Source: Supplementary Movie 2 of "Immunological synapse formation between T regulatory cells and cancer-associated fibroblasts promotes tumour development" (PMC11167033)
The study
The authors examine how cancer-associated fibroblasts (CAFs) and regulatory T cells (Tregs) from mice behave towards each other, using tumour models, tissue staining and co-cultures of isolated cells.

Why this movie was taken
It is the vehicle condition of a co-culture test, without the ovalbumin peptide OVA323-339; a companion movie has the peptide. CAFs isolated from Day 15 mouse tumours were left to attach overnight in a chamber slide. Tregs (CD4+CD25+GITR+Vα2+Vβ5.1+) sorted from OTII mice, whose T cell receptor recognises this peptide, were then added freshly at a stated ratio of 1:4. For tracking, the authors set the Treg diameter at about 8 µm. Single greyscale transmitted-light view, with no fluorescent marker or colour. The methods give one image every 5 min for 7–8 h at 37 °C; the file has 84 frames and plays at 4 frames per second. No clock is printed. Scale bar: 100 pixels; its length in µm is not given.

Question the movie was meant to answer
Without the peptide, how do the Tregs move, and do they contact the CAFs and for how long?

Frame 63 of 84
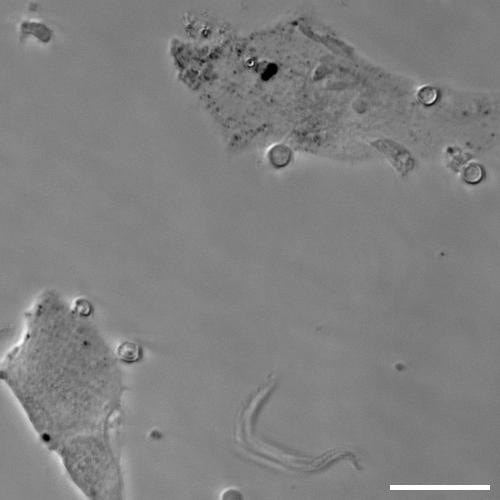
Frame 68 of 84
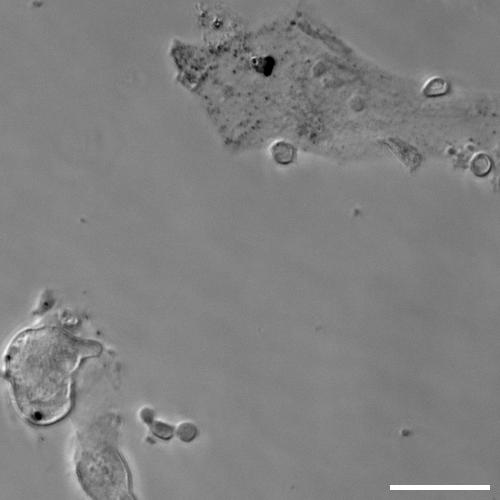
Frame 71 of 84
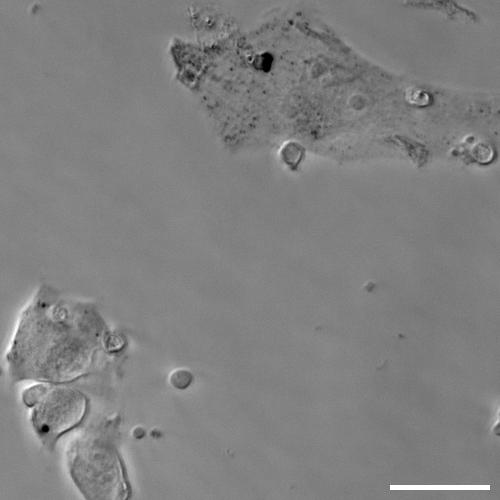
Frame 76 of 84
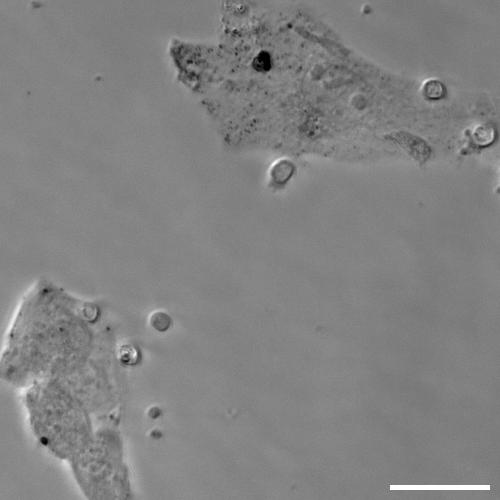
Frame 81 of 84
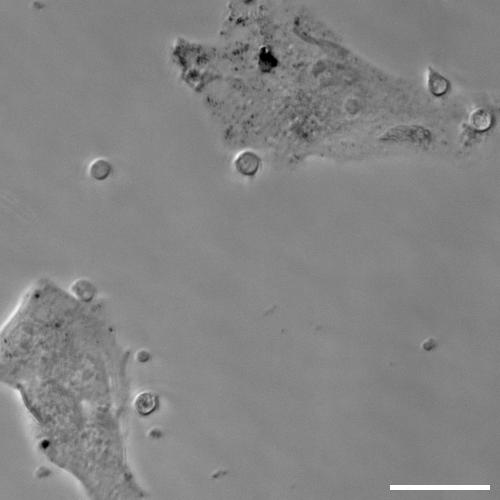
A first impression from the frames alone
A Treg stays on the CAF's residue when the CAF body withdraws, then is overlapped by the returning daughter. Seen: as the margin pulls in, this Treg remains among residue and flattens, loses its bright rim and lies inside the daughter's outline at frames 69-72, and is back at the margin at 74-76. The flank Treg separates instead. Inference: the long 'CAF contact' may partly be adhesion to CAF-deposited matrix or retraction fibres, so contact duration need not report binding to the CAF body.

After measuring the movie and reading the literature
T cells stay with fibroblasts that divide
When a fibroblast pulled in its edges to divide, one of two T cells touching it moved inwards with the edge rather than staying behind, and was then overlapped by the re-spreading daughter; in the companion movie one T cell did stay on a tail left by a dividing fibroblast, but that tail still looked joined to the cell by a thin strand.

What the Treg holds on to cannot be tested here: nothing is labelled. The counts are small: two dividing fibroblasts in two movies, and three touching Tregs, of which two stayed and one left.

The retraction in frames 64-76 has an ordinary cause. The lower fibroblast rounds up by frame 67, cleaves at 69, and its daughters flatten over the old footprint at 70-74. Retraction fibres and daughters refilling the mother's outline are known (PMC7614879).

The first reader said the Treg stayed on residue while the fibroblast withdrew. The track disagrees. Between frames 62 and 65 the Treg moved about 26 px inward with the edge, while the residue clump moved only a few px. Against my reading, intensity profiles show a bright band of roughly 5-10 px between Treg and edge at 65-66, either halo or a true gap; at 67-68 the nearest columns show none. The flank Treg left the retracted cell at 68; a Treg was back at 69.

The overlap holds. The Treg lies inside the returning daughter's outline at 69-72 and is at the margin again by 73-74. Its bright rim falls from 205-217 to 151-154 grey levels and recovers. The same fall at 76-77, over thin fibroblast, makes this an optical effect of overlap; flattening is not shown.

The companion movie with peptide is clearer. A Treg stays on a fibroblast's tail fragment at frames 29-37 while the rounded body is 40-74 px away, and from about 40-41 lies within the re-spread daughter. A thin beaded strand joins fragment and body. That resembles the tether the first reader named as refuting, though only membrane labelling could show continuity. Treg identity at 38-40 is inferred.

The paper scores contact by overlap with a contrast-based fibroblast mask, which by design cannot tell body from tail. In my emulation the mask reached the painted-out Treg in 9 of 9 tail frames, and in none once the fragment was erased. But with Tregs left in, 6 of 7 free controls also joined a large mask, so this does not show how the authors' corrected masks behaved. It does not overturn the comparison in Fig. 3b.

I found no mention of fibroblast division in the co-culture in the text, figures and supplements read. Supplementary Fig. 5a shows ICAM-1 on these fibroblasts, making peptide-free adhesion plausible. What is left as new is only that two of three Tregs stayed with a dividing fibroblast. The deciding test is membrane and fibronectin labels during mitosis, and Treg dwell on cell-free footprints.

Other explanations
1. Adhesion to CAF-deposited matrix independent of the cell (first reader). For: residue surrounds the Treg at 65-68, a bright band separates it from the edge at 65-66. Against: it moved about 26 px with the edge while the residue clump stayed; in Movie 1 the residue is a thick tethered fragment. About 0.2 as main cause.
2. Passive carriage or a Treg simply lying beside the sheet. For: no peptide, shift matches edge movement. Against: association from about frame 48 to the end. About 0.25 as a contributor.
3. Active crawling that coincides with the edge. For: Tregs here move tens of px per frame; the flank Treg came and went. About 0.15.
4. Optical change read as flattening: rim loss recurs at 76-77 when the Treg overlies thin CAF. About 0.75 for that detail.
5. Drift or splicing: no support.

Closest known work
Nearest opened: PMC7614879: mitotic cells stay tied by retraction fibres and daughters re-spread into the mother's footprint. Same division behaviour; no T cells. Left as new: only that a Treg remained associated through it (2 of 3 Tregs).
PMC7619237 (opened): mesenchymal-like cells can keep protrusions through mitosis, as with the Movie 1 tail; no immune partner.
PMC11167033 (source, opened): same movies, contact duration only.
PMC8100528 (opened): T cell contacts with astrocytes, partly MHC-dependent; no division.
PMC10104879 (abstract only): mitotic cells weaken matrix adhesion and strengthen adhesion to neighbours; not T cells.
PMC11473597 (abstract only): migrasome review; no such Treg dwell in the abstract.
Ten abstract searches found no Treg held through fibroblast mitosis; weak evidence of absence.

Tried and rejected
'Treg stays while the body withdraws': rejected for the main movie by the track. My earlier 0-5 px eye-read gap: widened to 0-10 px after profiles. Flattening: not supported, ring persists. Drift and splicing. PHANTAST emulation as proof of miscounting: not specific (6 of 7 free controls joined a large mask); sigma 4 failed its positive control. Anaphase-like plates at frames 56-57 and whether the mother was binucleate: not resolved.

